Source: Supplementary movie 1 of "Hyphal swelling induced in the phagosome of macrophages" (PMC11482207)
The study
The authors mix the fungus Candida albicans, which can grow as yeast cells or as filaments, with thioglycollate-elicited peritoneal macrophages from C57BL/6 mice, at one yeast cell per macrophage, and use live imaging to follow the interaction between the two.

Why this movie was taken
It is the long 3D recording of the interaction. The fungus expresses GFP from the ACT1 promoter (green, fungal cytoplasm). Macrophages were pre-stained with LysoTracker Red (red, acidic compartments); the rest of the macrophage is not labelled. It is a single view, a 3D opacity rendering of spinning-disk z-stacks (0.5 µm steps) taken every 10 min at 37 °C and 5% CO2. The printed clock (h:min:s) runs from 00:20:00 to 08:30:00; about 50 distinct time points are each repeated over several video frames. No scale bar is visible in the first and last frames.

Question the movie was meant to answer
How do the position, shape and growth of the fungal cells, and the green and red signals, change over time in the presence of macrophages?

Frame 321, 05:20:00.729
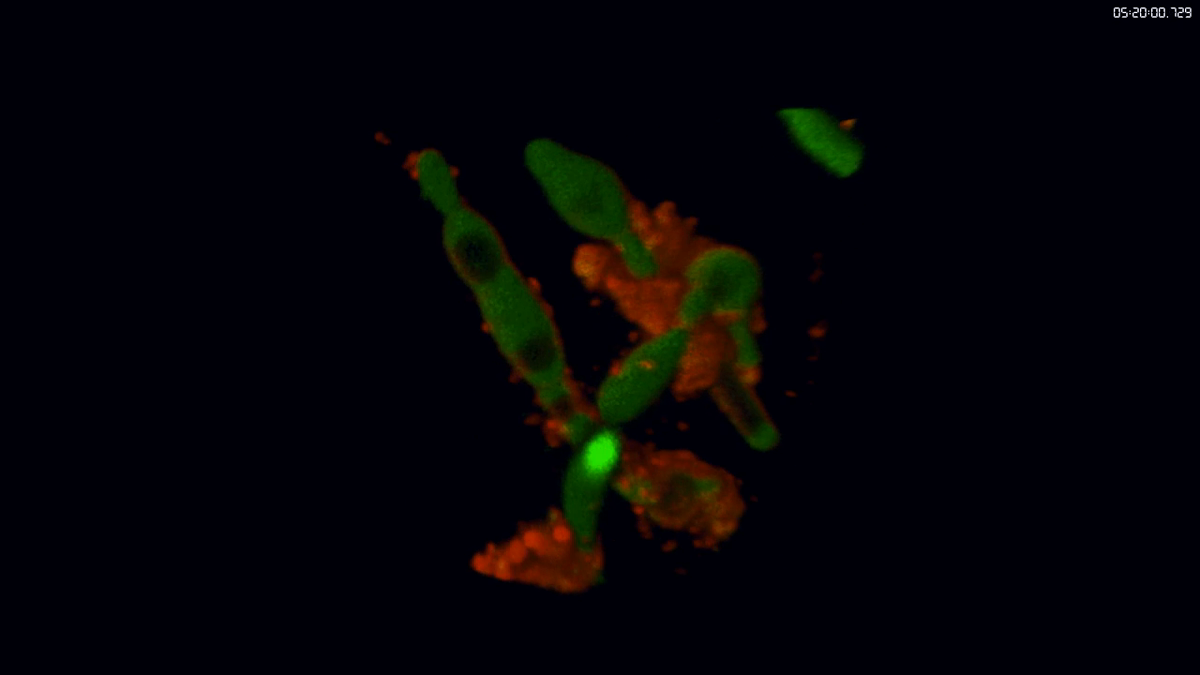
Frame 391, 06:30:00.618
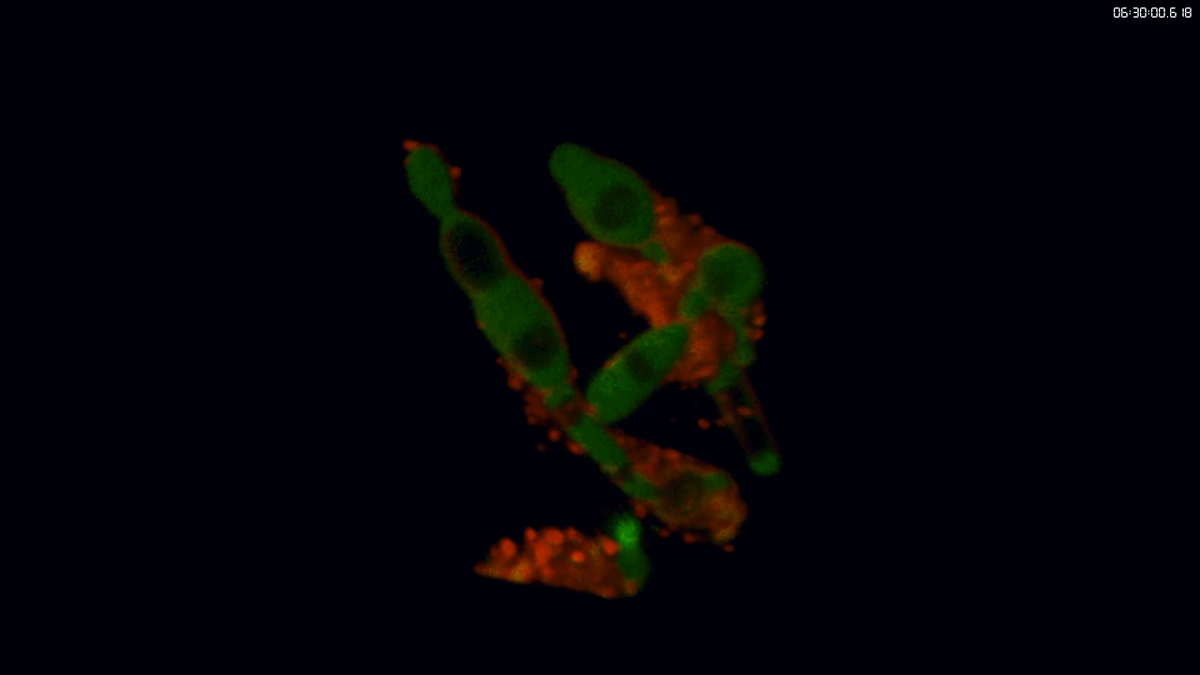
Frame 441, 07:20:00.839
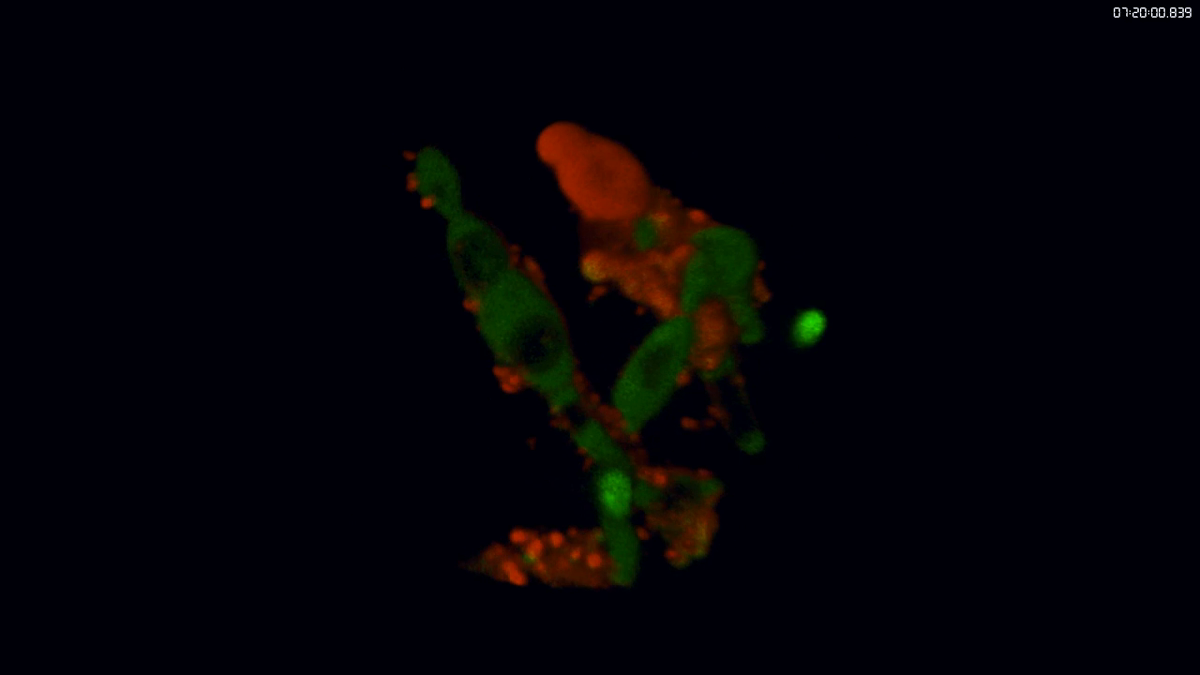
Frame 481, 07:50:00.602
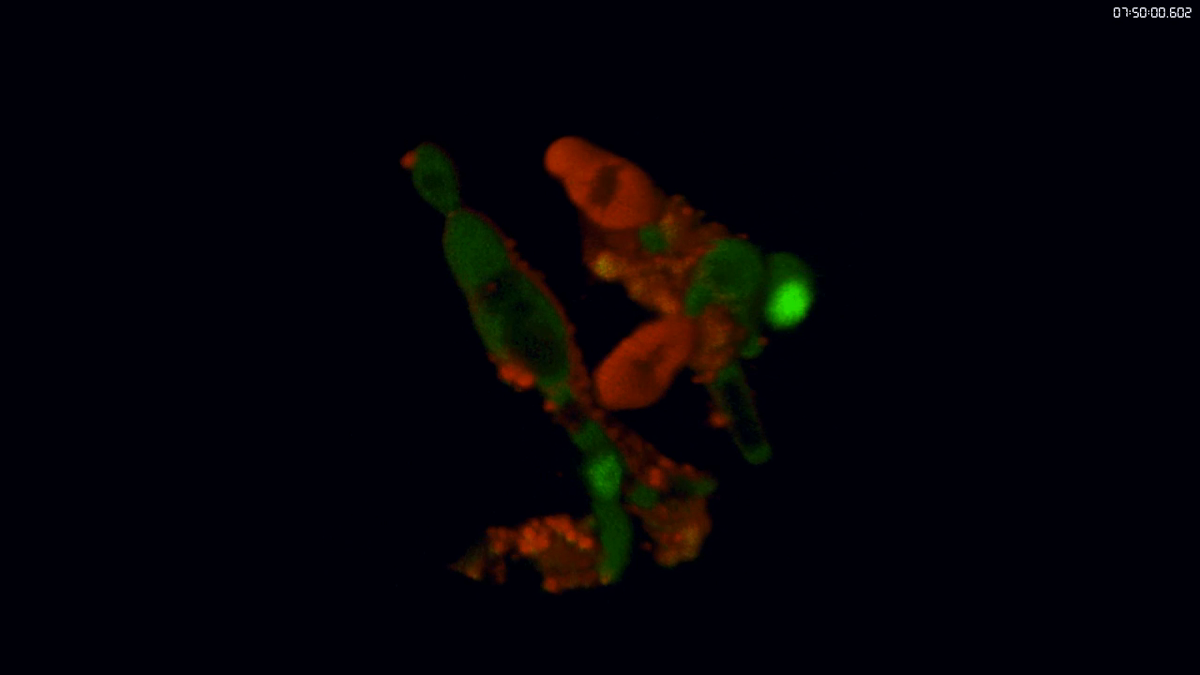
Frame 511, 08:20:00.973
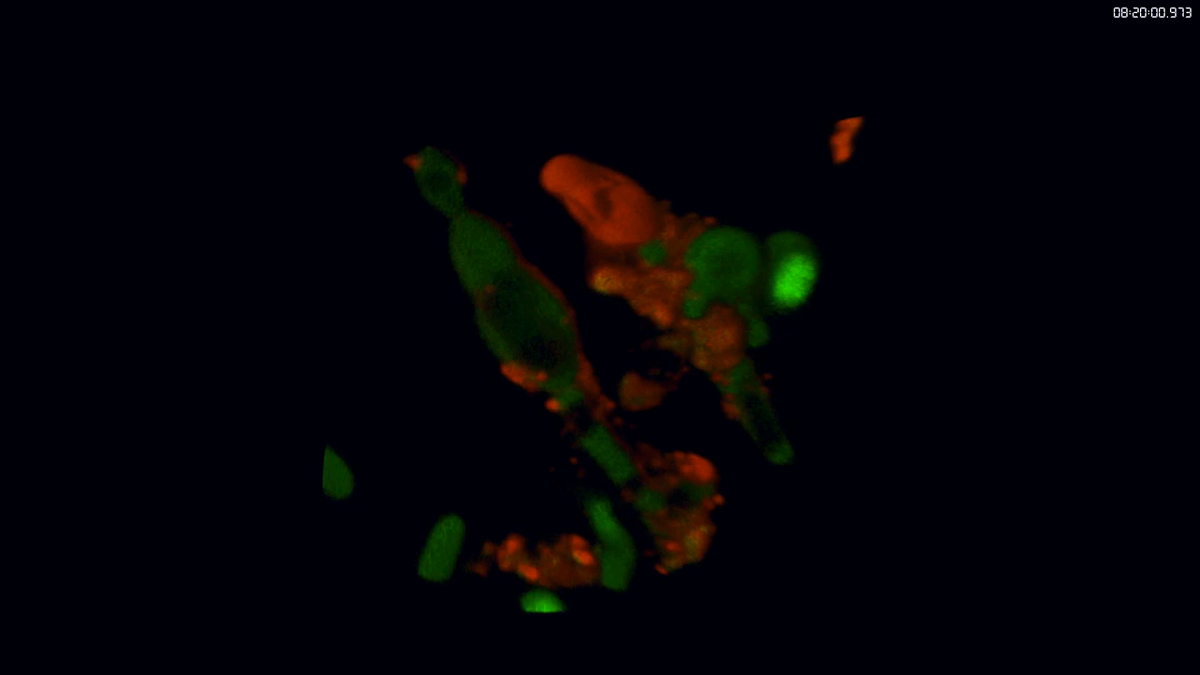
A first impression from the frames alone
A fungal compartment swaps GFP for LysoTracker within about 20 min, cytoplasm first and vacuole later. Seen: at 06:30 the compartment is GFP-filled around a round dark vacuole. At 06:40 GFP is patchy and concentrated at the base. At 06:50 GFP is gone and LysoTracker fills the cytoplasm while the vacuole stays dark. By 07:10 the vacuole area is filled too and the outline is intact. Inference: the plasma membrane failed before the vacuolar membrane, and dye from the macrophage then bound or concentrated in the corpse. The event comes hours after engulfment and is switch-like, which does not look like slow digestion. GFP quenching by acid is an alternative for part of the GFP loss.

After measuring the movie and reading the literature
A trapped fungal compartment dies, losing green first
In two of two dying compartments of one Candida filament held by one macrophage, the green protein dimmed at least one 10-minute step before the macrophage's red dye filled the compartment; the paper already prints this swap as cell death, and the reported step of cytoplasm first and vacuole later is clear in only one of the two.

The decisive tests (death dye, tonoplast marker, pH-insensitive reporter, raw stacks) cannot be run on this movie, and the one repeat of the vacuole order that could be tested did not show it.

A swollen tip compartment of a Candida filament, held by a macrophage for hours, changes from living-looking to dead-looking over two or three 10 min stacks. At 06:30 its cytoplasm is green around a dark vacuole. At 06:40 green has dimmed and red has not arrived. At 06:50 the cytoplasm is red and the vacuole dark (red ratio 0.37); by 07:00-07:10 the ratio is 0.75-0.86 with the outline intact. Live neighbours and the macrophage hold their brightness, so gain, focus and bleaching do not explain it. The first reader's description of this compartment stands.

A second swollen compartment of the same filament gives a comparison. Green dims at 07:30 before red fills it at 07:40 (R8/G44, R12/G17, R92/G20). So GFP dimming before dye entry holds in 2 of 2 deaths. The vacuole lag does not: in the first red stack the middle is already at 0.69, and it darkens to 0.54 next. A lag shorter than 10 min could be missed, but 'cytoplasm first' rests on 1 of 2. Even in the first compartment a dark cleft returns (0.49 at 07:50) and fades by 08:30.

The 'GFP at the base' at 06:40 is a bright block against the macrophage's red mass. It could be spilled cytoplasm, but 21-99% lies outside the old outline depending on alignment, and some shift fits it almost wholly inside. I do not claim a spill.

The simplest account is abrupt, compartment-limited death with loss of plasma-membrane integrity. This is inferred: LysoTracker is a membrane-permeant weak base, and acid quenching may cause part of the GFP loss. A surviving tonoplast is one explanation of the dark vacuole in one event; poor dye binding in sap or overlying cytoplasm is at least as likely across both.

The core is in the paper. Fig. 1C marks this compartment in this movie at 6h50 and 7h50 as LTR permeabilization with GFP loss, indicating death; Fig. 5 shows a similar cell and Results use it as the death proxy. All six figures were opened. Penetration of dead Candida by the dye is known, as are sudden expulsion and septum-limited death in other fungi. What is left is a small timing point, from two compartments of one filament, that GFP goes before the dye enters.

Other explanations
1. Acid quenching of GFP with the membrane still intact. About 0.4 as a contributor, 0.1 as the whole story. FOR: GFP dims before red in 2 of 2. AGAINST: solid red fill with no GFP recovery to 08:30 in event 1; a bright low-red GFP block persists at 06:40. Untested without a pH-insensitive reporter.
2. Different dye binding or dilution in watery sap, or overlying red cytoplasm, rather than a tonoplast barrier. About 0.5 for the vacuole part. FOR: event 2 is only partly dark from the start and darkens later; event 1 re-forms a cleft. AGAINST: sharp round dark vacuole at 06:50 and a rise from 0.37 to 0.75 in 10 min, event 1.
3. Rendering or stack artefact (occlusion, z-clipping, movement during the stack). About 0.1 for the intermediate state, under 0.03 for the whole swap. FOR: rendered data; the compartment moves relative to the macrophage at 06:30-06:50; the red lining of another tube also drops at 06:40 (p90 33 to 13). AGAINST: only the dying compartment hollows out, both times, and the LTR-only panel of Fig. 1C shows the ring at 6h50.
4. Surface or phagosome-rim stain only. About 0.05. AGAINST: red fills the full width around a separate round vacuole in event 1, and axis profiles are filled in both events.

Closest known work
Nearest: PMC11482207 (source, opened): the same event in the same movie, printed as death by LTR entry plus GFP loss. Left as new: GFP dims at least one step before LTR fills (2 of 2), and a vacuole lag in 1 of 2; the paper says the changes 'always occurred concomitantly'.
PMC4324242 (opened, passages): LTR peripheral to live C. albicans and penetrating dead ones; cells were dead when eaten, no sequence.
PMC6230929 (opened, passages): photo-oxidized S. cerevisiae; membrane breach, sudden shrinkage and expulsion of content; no phagocyte.
PMC6078979 (opened, passages): azole-treated Aspergillus; sudden hyphal shrinkage, cytoplasm release, septa protecting survival; no macrophage.
PMC8053999 (opened, keyword passages): macrophages fold hyphae; no such swap in those passages.
PMC4363425 (opened, passages): LTR timing on Candida phagosomes, not interior staining at death.
PMC8623074 (abstract only, not opened): dye-induced vacuolar permeabilization in yeast.

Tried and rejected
Repeat of the vacuole lag in the second death: tested with axis profiles and not found (0.69 in the first red stack, 0.54 next). Its axis ends were set by hand. Automatic outlines at 401, 411, 451 and 461 merged or failed and were not used. A second GFP spill at 07:30: rejected, the box overlaps the live compartment's end (358 against 274 green px). Dye transfer from the visible macrophage mass: no support, its red hardly changed. Phagosome-wide event at 06:40: the red lining of another tube fell (p90 33 to 13), but not at the second death (18 to 16); left open. Earlier deaths (02:30-04:10) viewed but too occluded to score. The second compartment's red area fell from 4,523 to 720 px between 07:50 and 08:00; cause unknown.

